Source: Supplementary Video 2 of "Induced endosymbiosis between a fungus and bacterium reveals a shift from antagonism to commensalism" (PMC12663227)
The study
The authors use fluidic force microscopy to inject a free-living bacterium, Ralstonia pickettii, into the cytosol of germlings of an endosymbiont-free (non-host, NH) strain of the fungus Rhizopus microsporus, and follow both partners in the growing fungus and across spore generations.

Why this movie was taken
It is part of the basic description of the fungus after injection, before any serial passaging. It is a single panel showing living NH mycelium that contains injected bacteria. Grey is brightfield; red is mCherry made by the R. pickettii cells, shown as a contrast-adjusted 2D projection of a z-stack. The fungus itself carries no fluorescent label. The printed clock runs from 0.0 to 11.5 min; the time since injection is not stated. The scale bar in the frames is labelled 50 µm (the written legend says 20 µm, so the scale is not certain).

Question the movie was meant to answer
Where are the bacteria inside the hyphae, and how do they and the visible contents of the fungus behave over several minutes?

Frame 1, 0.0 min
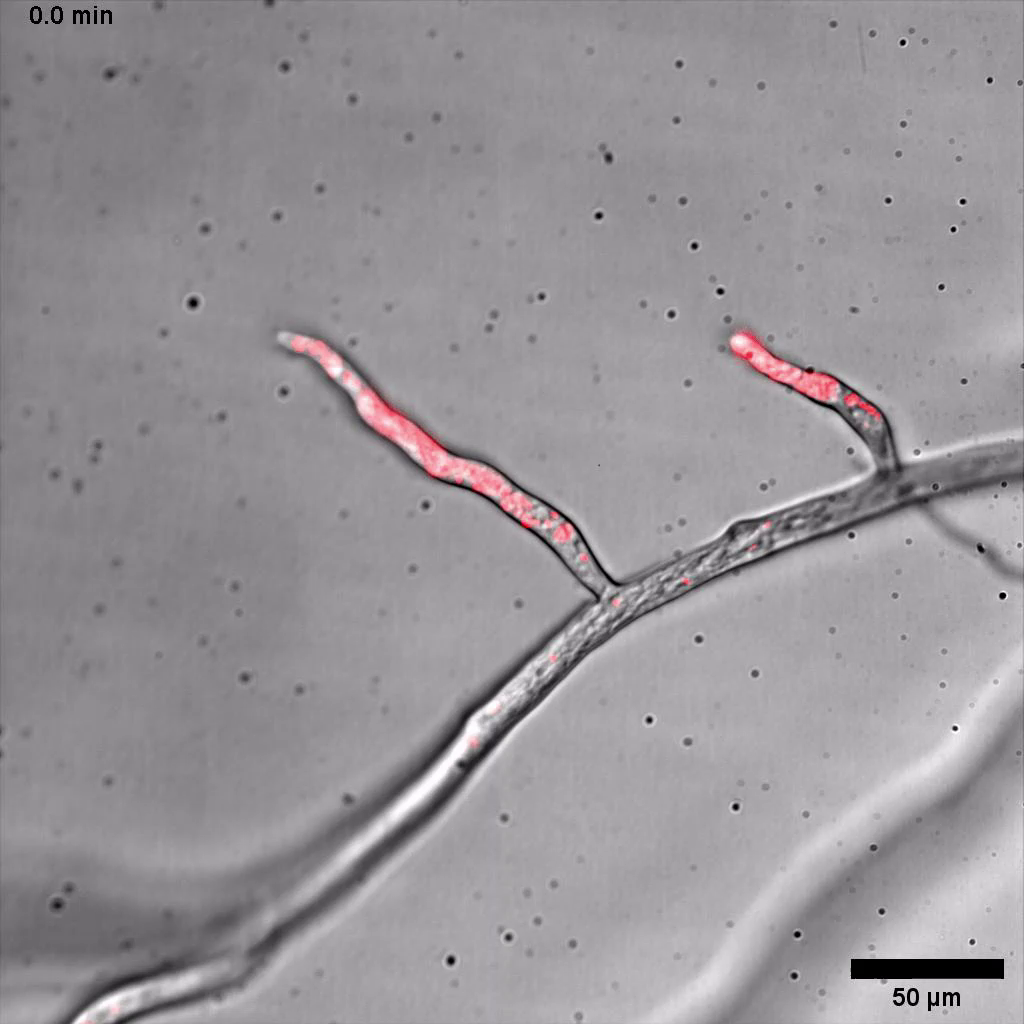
The fungus is a *Rhizopus* mycelium, whose hyphae in this group are tubes with few cross-walls, so many nuclei, mitochondria and vacuoles share one continuous cytoplasm. Turgor and secretory vesicles delivered to the apex drive growth, while motors and pressure-driven bulk flow move contents along the tube. Any bacterium free in that cytosol could be carried too. This strain normally houses no endosymbiont, so the experiment asks where injected *R. pickettii* settle and whether they travel with the host's contents.

At the start, the bacteria are distributed very unevenly. mCherry nearly fills much of two short side branches, whereas the parent hypha holds only scattered spots, probably single cells or small groups. Toward the base of the longer branch, the packed mass breaks into rounded clumps and then isolated spots, and its extreme apex is nearly free of signal; in the shorter branch, bacteria reach the tip. Local multiplication or trapping of bacteria carried in by flow could each produce such crowding, and one frame cannot separate them.

The parent hypha keeps dense, granular contents drawn into lengthwise streaks, consistent with organized, possibly streaming cytoplasm. Whether it is moving, and whether the packed branches still exchange material with it, remains to be seen.

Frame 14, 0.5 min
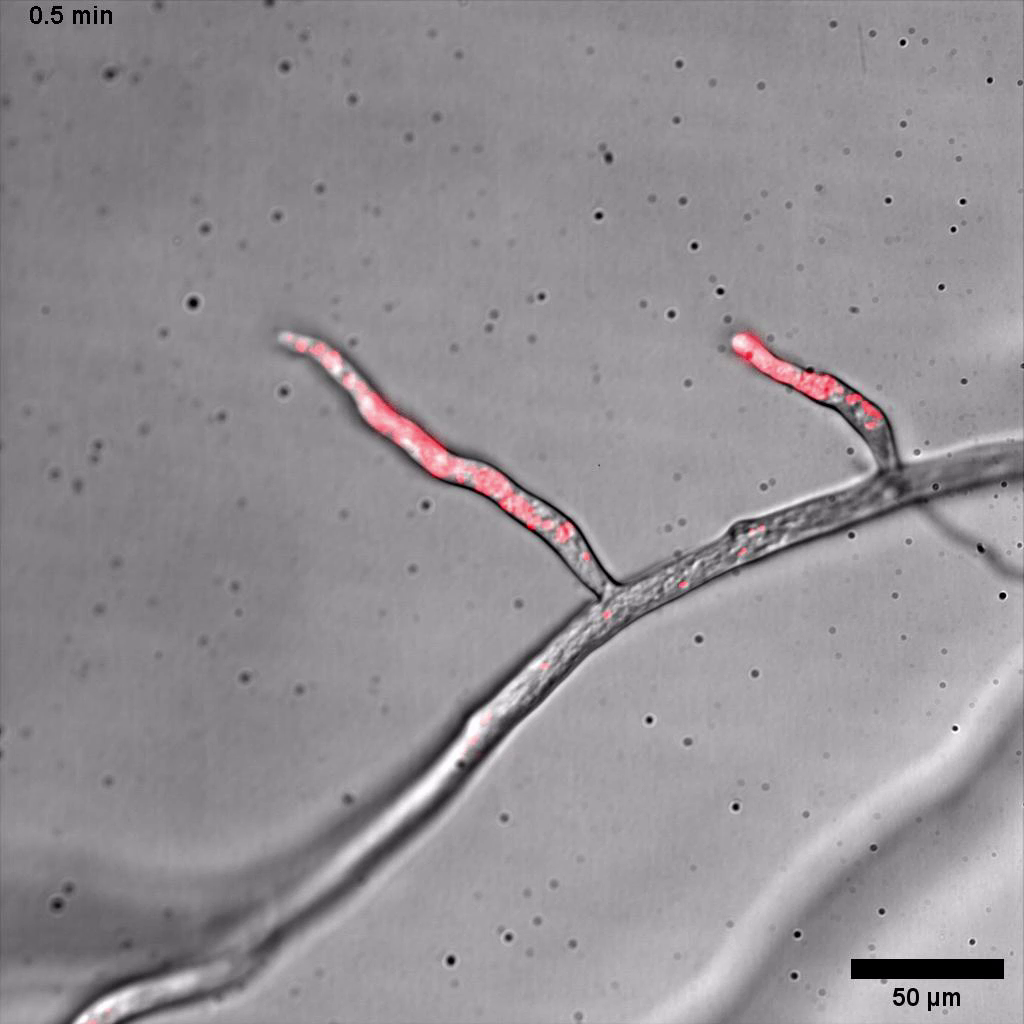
The parent hypha's cytoplasm is moving and carrying bacteria with it. Several sparse mCherry spots shift the same way, from the short branch's junction toward and past the longer branch, by roughly 2 to 5 µm in half a minute if the 50 µm bar is right. The unlabelled granules around them slide the same way too, by up to about 2 µm. Diffusion would not give a shared direction, and a common drift of granules and bacteria points to slow bulk flow with bacteria as passengers; motor-driven movement of the whole cytoplasm is less likely but possible. One spot beside the wall moves least, as wall drag would predict, though local tethering could do the same.

The packed branches do not join this drift. Their dense cores stay put, and bacteria loosen or regroup mainly at the edges: separate spots appear closer to the longer branch's apex, and clumps in the short branch shift slightly toward its base. Crowding probably limits movement in the cores. Neither branch visibly lengthens, and no bacterium is seen crossing a junction, so exchange with the parent remains unproven.

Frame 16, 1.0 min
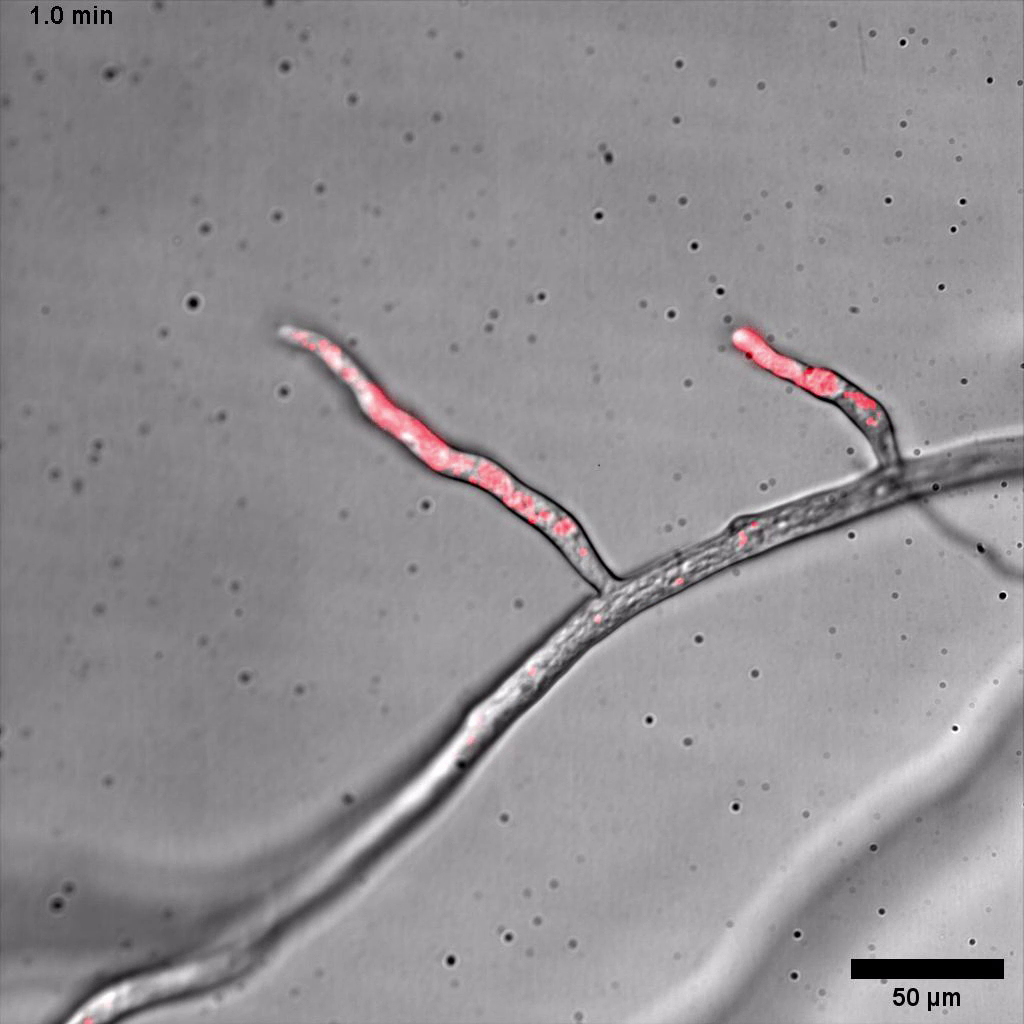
The parent hypha's cytoplasm keeps flowing the same way, so the drift is sustained and not a brief fluctuation. The whole hypha shifts sideways by nearly 2 µm in this half minute; allowing for that, two bacterial spots beyond the longer branch's junction move on by about 4 to 5 µm, while the one beside the wall advances only about 1 µm. It is slowed but not fixed, which fits wall drag or brief adhesion better than firm tethering. The granules travel about 3 to 5 µm downstream, much like the freer bacteria. In a natural pairing, *Mycetohabitans rhizoxinica* moves both with and against the flow and faster than it, probably on microtubules [PMC11560845]; *R. pickettii* here shows neither, so bulk flow is the likelier carrier. Bacteria beside the small bulge regroup, and their individual paths are unclear. The spots passing the longer branch stay in the parent hypha.

Inside the branches, bacteria rearrange without a shared direction. The short branch's basal clump loosens and one spot sits nearer the base, while the foremost spots in the longer branch no longer reach its apex, so their earlier approach was not a net advance. The longer branch's basal spot barely moves, suggesting little flow through that neck. Its cause, whether crowding or a cross-wall, cannot be told.

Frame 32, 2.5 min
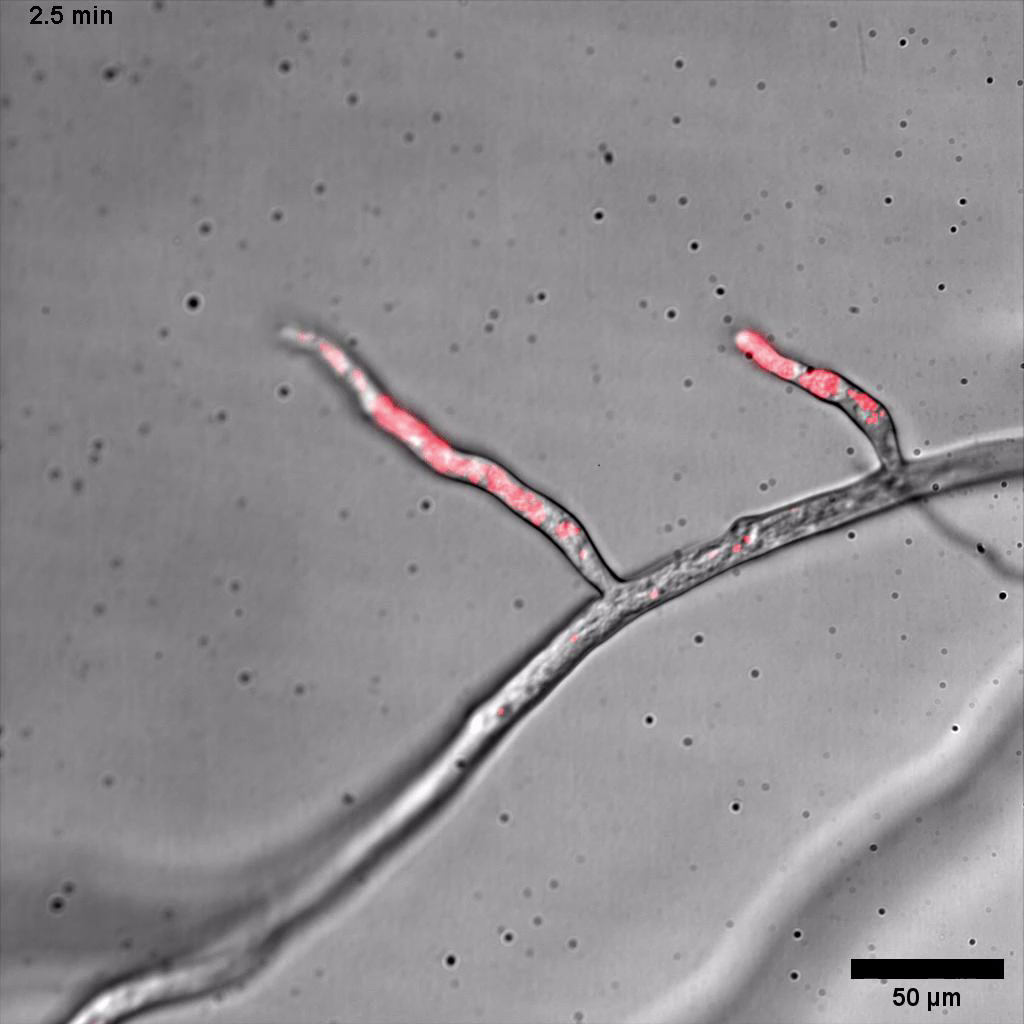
The parent hypha keeps carrying bacteria in the same direction, now far enough to show steady transport past the longer branch. Three spots on either side of its junction move about 9, 10 and 16 µm, roughly 0.1 to 0.2 µm/s, the farthest downstream moving fastest. The spot that had lagged beside the wall now keeps pace with the next one as it shifts slightly inward. This supports drag over a lasting tether, though speed also varies along the hypha. Beside the bulge, a bacterial group strings out downstream, as unequal flow across the tube would cause.

The longer branch's basal clump and spot stay almost in place, so that flow does not pass appreciably through its neck. Farther along, bacteria thin out between the packed core and apex, probably by local rearrangement or moving out of focus. The short branch's basal bacteria regroup without leaving it. Neither branch clearly lengthens.

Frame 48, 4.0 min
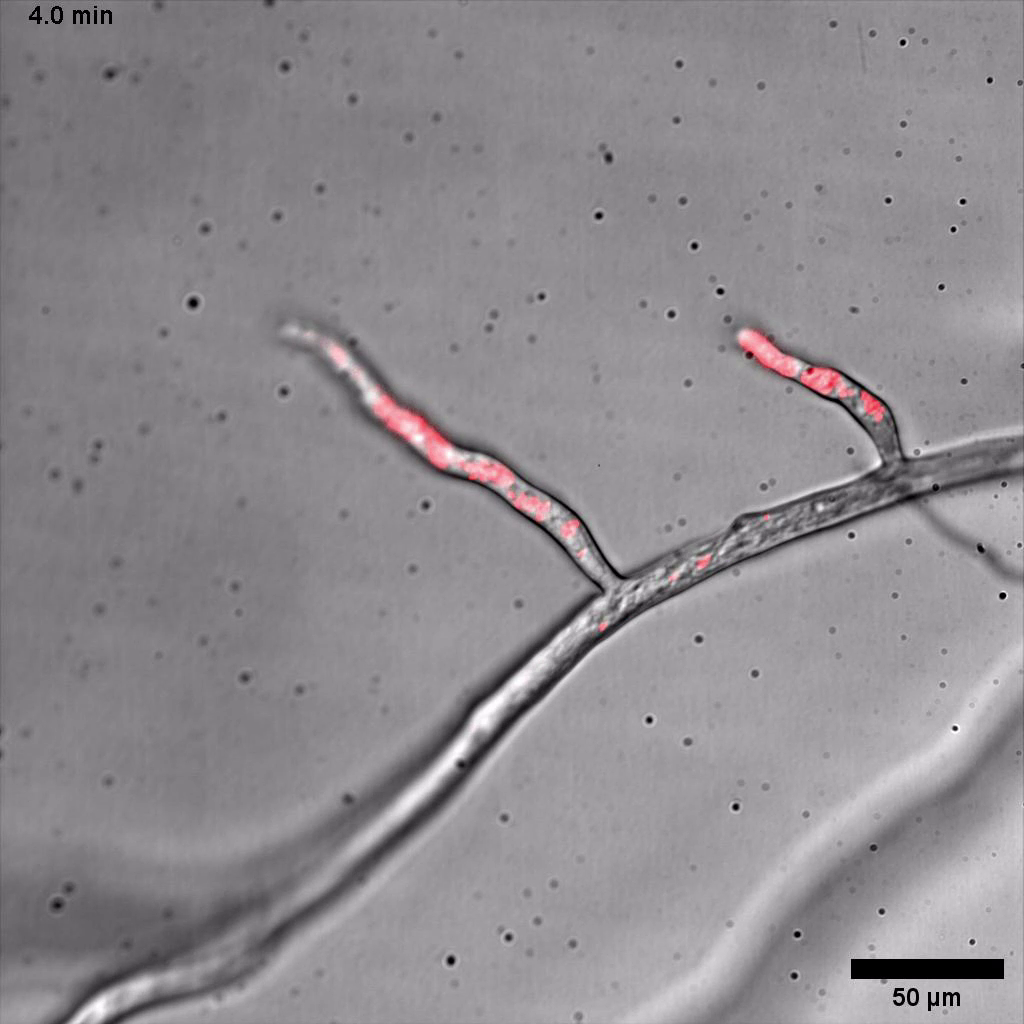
The parent hypha's cytoplasm still carries bacteria the same way, but at uneven speed. The spot that once lagged beside the wall now passes the longer branch's junction, covering about 20 µm in 1.5 minutes. It is the fastest spot that can be followed, although by now it lies even closer to that same wall, about 2 µm from it in this projection. That weakens my wall-drag explanation: local currents through the crowded contents may matter more. Two bacterial spots that left the bulge draw together into one elongated group as the rear one catches up. Another, arriving from upstream, slows beside the bulge. The two farthest downstream fade and disappear, probably by leaving the imaged depth; nothing shows lysis.

No spot turns into the longer branch, whose basal clump stays put. Beyond it, the packed bacteria separate into more distinct clumps, probably as unlabelled host contents shift between them. Near the apex, mCherry fades in place as the tip itself blurs, so loss of focus is the likelier cause and not movement of bacteria. The short branch's basal bacteria gather more tightly. Neither tip visibly lengthens.

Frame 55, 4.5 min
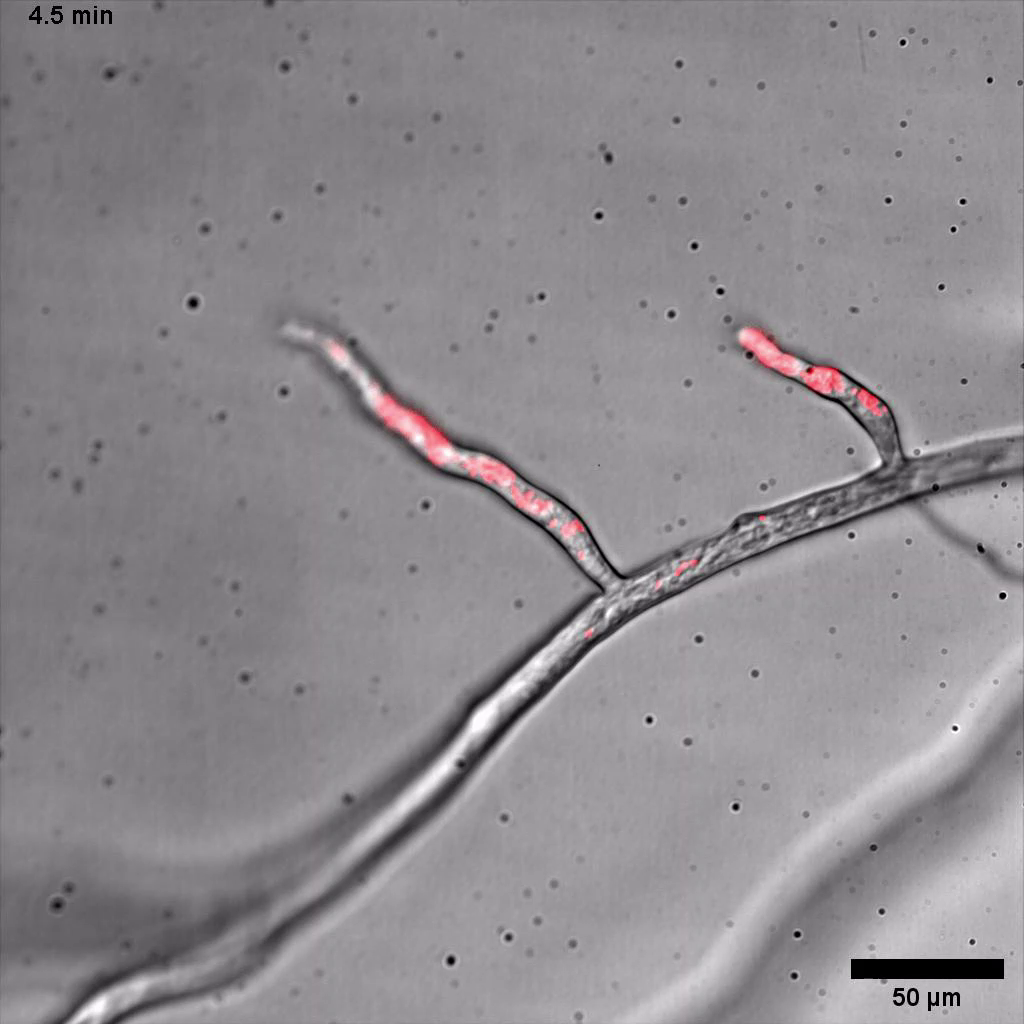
The parent hypha's cytoplasm keeps streaming, and bacteria some distance apart now move at nearly the same pace. The spot past the longer branch's junction, the small spot before it and the group behind each advance about 5 to 6 µm in half a minute, close to 0.2 µm/s. Such matched speeds suggest one shared current rather than bacteria swimming independently. The group also stretches lengthwise, probably because neighbouring streams drag its members unequally, so it is more likely a loose cluster than a rigid aggregate. Beside the bulge, a bacterium advances only about 1 µm, perhaps sheltered there by slow flow or held by nearby contents.

The longer branch's basal clump and spot again hold position, while the clump just beyond loosens into an irregular chain. The short branch's basal clump shifts about 2 µm tipward, reversing its earlier baseward drift, which fits local rearrangement better than net export. Neither tip lengthens.

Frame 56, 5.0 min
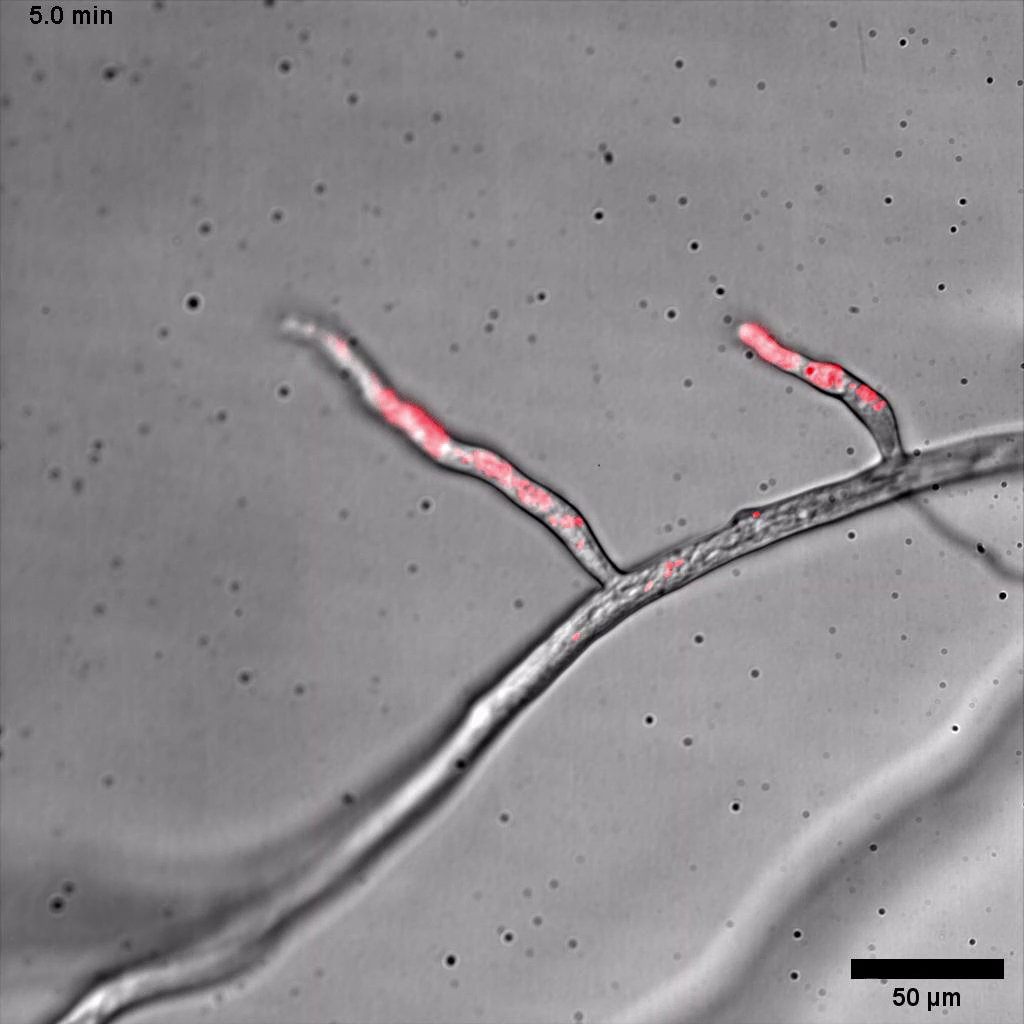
The parent hypha's cytoplasm keeps carrying bacteria downstream. After allowing for a sideways shift of the whole hypha by about 2 µm, the spot past the longer branch's junction and the small spot before it still advance roughly 4 to 5 µm, close to their previous pace. Within the following group, the rear bacteria move farther than those in front, so the group shortens and bends across the tube. It had stretched half a minute ago, so this reversal supports a loose cluster reshaped by uneven local currents or by host contents in its path.

Beside the bulge, the bacterium creeps only about 2 µm and now lies at the bulge's mouth, probably in slow cytoplasm near the wall; brief adhesion is also possible.

The branches' basal bacteria mostly move with the hypha itself, so their apparent tipward shift is not transport. The longer branch's basal clump widens across the tube, another local rearrangement. No bacterium crosses a junction.

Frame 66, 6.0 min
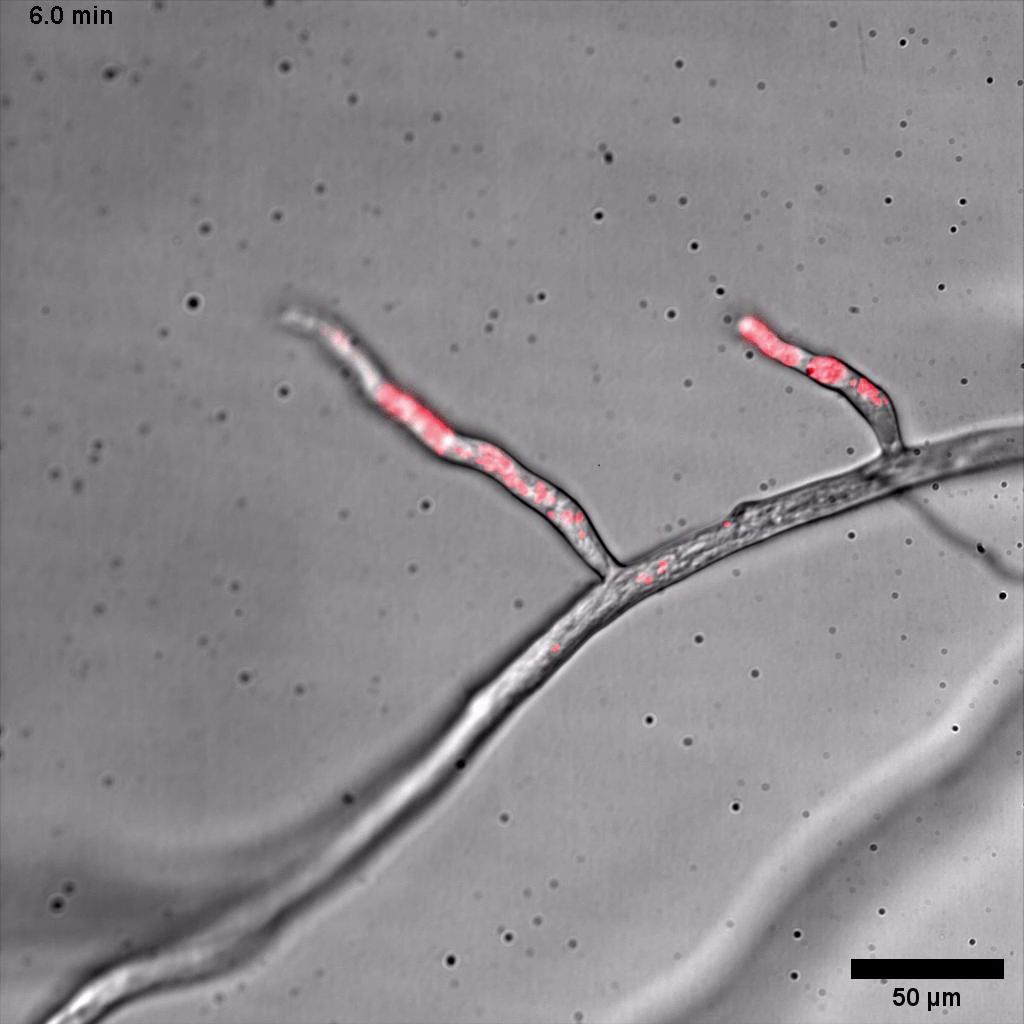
The bacterium that had lingered at the bulge is now carried downstream with the parent hypha's cytoplasm. Allowing for another sideways shift of the whole hypha by about 2 µm, it travels roughly 11 µm in the minute, speeding up from about 0.15 to 0.2 µm/s and still near the wall. The spot past the longer branch's junction covers about 9 µm. The bulge therefore delayed its bacterium without trapping it; slow cytoplasm or brief adhesion could have done so.

The loose group between these two lags. It advances only about 5 µm and catches up with the small spot ahead of it, which has nearly stopped, and together they resolve into two clumps just upstream of the junction. The matched pace at 4.5 minutes was thus temporary, and the current is not uniform along the tube. Probably larger unlabelled organelles or slow streams there hold these bacteria back.

In the longer branch, the mass beyond the basal clump breaks into more distinct clumps, again by local rearrangement. No bacterium enters either branch, and neither tip lengthens.

